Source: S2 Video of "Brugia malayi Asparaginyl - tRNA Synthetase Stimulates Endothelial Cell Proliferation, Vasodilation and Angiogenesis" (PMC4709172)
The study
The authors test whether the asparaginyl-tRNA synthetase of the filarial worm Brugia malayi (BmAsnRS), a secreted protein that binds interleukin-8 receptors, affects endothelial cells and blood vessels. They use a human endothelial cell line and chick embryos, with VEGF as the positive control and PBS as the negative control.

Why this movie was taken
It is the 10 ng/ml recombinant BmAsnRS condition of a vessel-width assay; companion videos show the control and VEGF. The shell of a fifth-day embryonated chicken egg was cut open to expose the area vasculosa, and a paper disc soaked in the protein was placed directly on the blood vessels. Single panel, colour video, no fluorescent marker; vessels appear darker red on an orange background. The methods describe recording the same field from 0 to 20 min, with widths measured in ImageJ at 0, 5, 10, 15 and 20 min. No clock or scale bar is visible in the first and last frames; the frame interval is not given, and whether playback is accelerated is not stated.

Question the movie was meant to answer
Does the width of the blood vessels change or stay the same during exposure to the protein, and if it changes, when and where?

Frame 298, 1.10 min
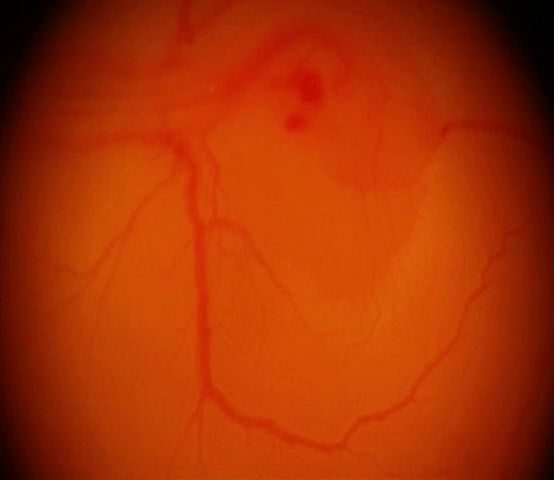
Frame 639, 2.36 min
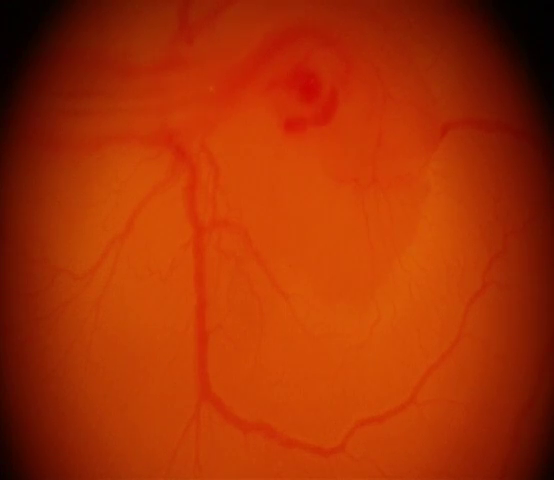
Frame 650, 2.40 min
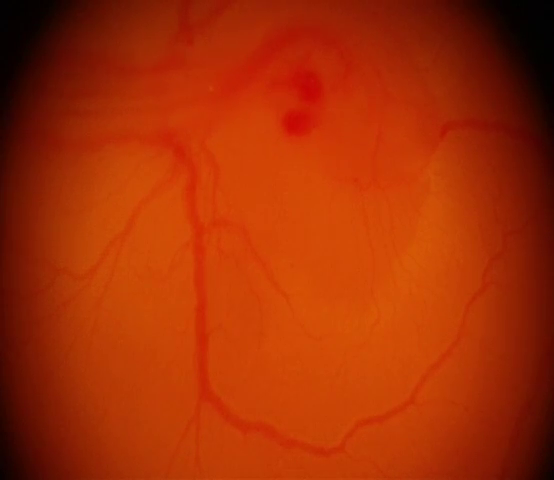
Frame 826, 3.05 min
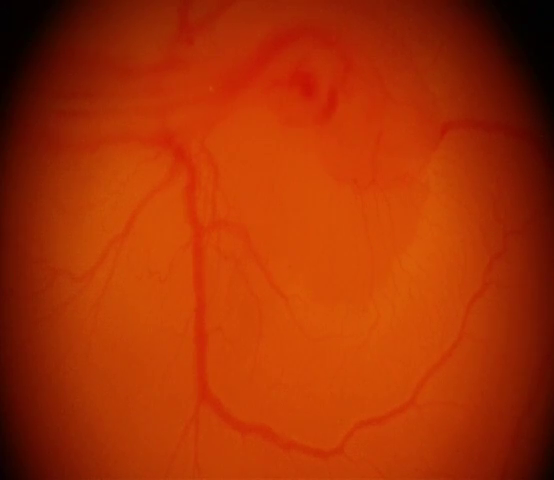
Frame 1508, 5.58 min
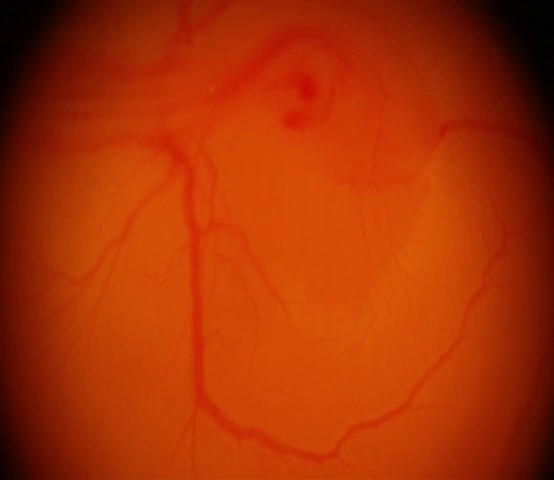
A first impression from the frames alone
Recurrent bouts of whole-heart overfilling, roughly spaced early, then clustered, then sparse. Seen: both chambers and the limb swell together for several seconds, far beyond the ordinary beat, then recover. Examples are near 2.3-2.4, 3.43, 4.57, 7.43, 14.86, 15.43, 16.00 and 18.86 min. My logged bouts (about 1.0, 2.4, 3.4, 4.6, 5.9, 7.0 min) lie about 1.0-1.4 min apart. Later intervals are irregular, with three bouts close together near 14.7, 15.3 and 16 min and then about three minutes without one. A single long diastole shared by all compartments implies paused or slowed pacing, conduction block, or a surge of venous return. Known: day-5 chick embryos show episodic spontaneous motility, and the amnion begins rhythmic contraction around this age; either could squeeze blood centrally. Inference: an intermittent pacemaker pause or an episodic motor or amnion rhythm drives the bouts. A filming artefact is unlikely because the yolk vessels stay unchanged in the same frames. No link to the protein is shown.

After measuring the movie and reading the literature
Embryo heart repeatedly overfills, then restarts slowly
In one day-5 chick embryo the heart overfilled 15 times in one clip, and after 13 of the 15 the first beat interval was longer than before; a lapse in the heart's own pacing fits best, but the cause is untested.

The deciding tests could not be run: only every tenth frame was readable, there is no ECG or temperature, and neither companion movie shows a usable heart. What follows concerns one embryo.

The overfilling is real. In 15 bouts both chambers and the curved limb darken well beyond the ordinary beat. A faint halo around the heart and small brightness dips accompany some bouts, but are far weaker.

The vessels are not unchanged, as the first reader thought. A left vitelline artery pales in 14 of 15 bouts, an apparent dorsal aorta in 11, and a body vein darkens in 10, each by 2-3%. This suits interrupted pumping, but the trunk vessel leaves its sham range in only 7 of 15.

The clock is doubtful too. Frames one to three apart look alike in phase, so a beat takes about 30 movie frames: 9 per minute if the clip spans 20 minutes, near 60 at ordinary video speed. I infer real-speed playback, with bouts of one to two seconds about every ten seconds. The paper says time lapse, and a beat close to the frame rate would look the same.

A pacing lapse fits best, at about even odds. The gap between full emptyings is at least 2.18 normal cycles in 14 of 15 bouts, and the first interval afterwards is longer than before in 13 of 15. In six bouts the lower chamber dips and refills while the upper stays full, which resembles escape beats but also means those are not complete standstills. Motion of body, amnion or yolk at onset is rarely above sham (1, 0 and 1 of 15), arguing against a squeeze, although small pressures would be missed.

The strongest contrary result is filling speed: in 10 of 15 bouts the upper chamber rises faster in one step than in any regular beat. That favours a surge of venous return or missing frames. Also, four bouts were not preceded by faster beats, and one gap was only 1.32 cycles.

Timing is irregular. A random process with a short recovery time fits (P=0.12), so the claimed early, clustered and sparse phases are not established.

Nothing ties this to the protein. The passages read do not mention heart rhythm and Fig 7 crops the heart out. Pauses with fast-slow alternation are known from adult pacemakers (PMC4337365). What is left as new is this one embryonic case; eight searches found no chick match, which is weak evidence of absence.

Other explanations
1. Surge of venous return, about 18%. For: unusually fast filling in 10 of 15. Against: delayed emptying in 14 of 15, post-bout slowing in 13 of 15, arterial paling.
2. AV or other conduction block, about 12%. For: lower chamber overfills. Against: the upper chamber overfills too and shows no resolved emptying in bouts; chamber names are inferred.
3. Aliasing, about 8%. Cannot make the overfilling, which exceeds the regular range, but could distort beat intervals and their trends. Not excluded.
4. Squeeze by embryo or amnion, about 7%. Motion at onset exceeded the sham 95th percentile in 1, 0 and 1 of 15 for body, amnion and yolk. The measure is noise-limited; small pressure changes would be missed.
5. Missing frames or a splice, about 5%. Could explain fast filling; drift looks smooth, but frames between the kept ones were not seen.
Protein effect: cannot be judged with one embryo and no usable control heart.

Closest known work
Nearest opened: PMC4337365 (passages), a review of intrinsic pacemaker dysrhythmia covering tachy-brady alternation, exit block and long atrial pauses. Same: pauses with fast-slow alternation. Differs: mostly adult mammalian, electrical; the passages report no such bouts in chick embryos. Left as new: only the case, one intact day-5 chick with visible overfilling in 15 bouts.
PMC6160536 (word search only): chick ischemia-reperfusion, no rhythm words found.
PMC12905712 (abstract, not opened): sinoatrial Wenckebach in a patient; shortening intervals then a dropped beat. Here 14 of 15 gaps exceed twice the cycle and 4 of 15 lack short intervals beforehand.
PMC4315581 (abstract, not opened): T. cruzi secreted proteins cause bradycardia in rat hearts; remote.
Anoxia-reoxygenation arrhythmia in isolated embryonic chick hearts is recalled from memory, unverified.

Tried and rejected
Sub-pixel registration of embryo and amnion flipped between positions, so motion was scored by high-passed frame difference. Trunk-vessel absorbance falls below the sham range in only 7 of 15 bouts. Spectra cannot exclude aliasing; apparent frequency runs about 0.26-0.40 per kept frame. S3 spectra found no beat, so absence of bouts there is no negative. S1 shows an oscillation of 36-72 frames, partly perhaps drift. All eight literature searches failed to return a matching chick rhythm study.

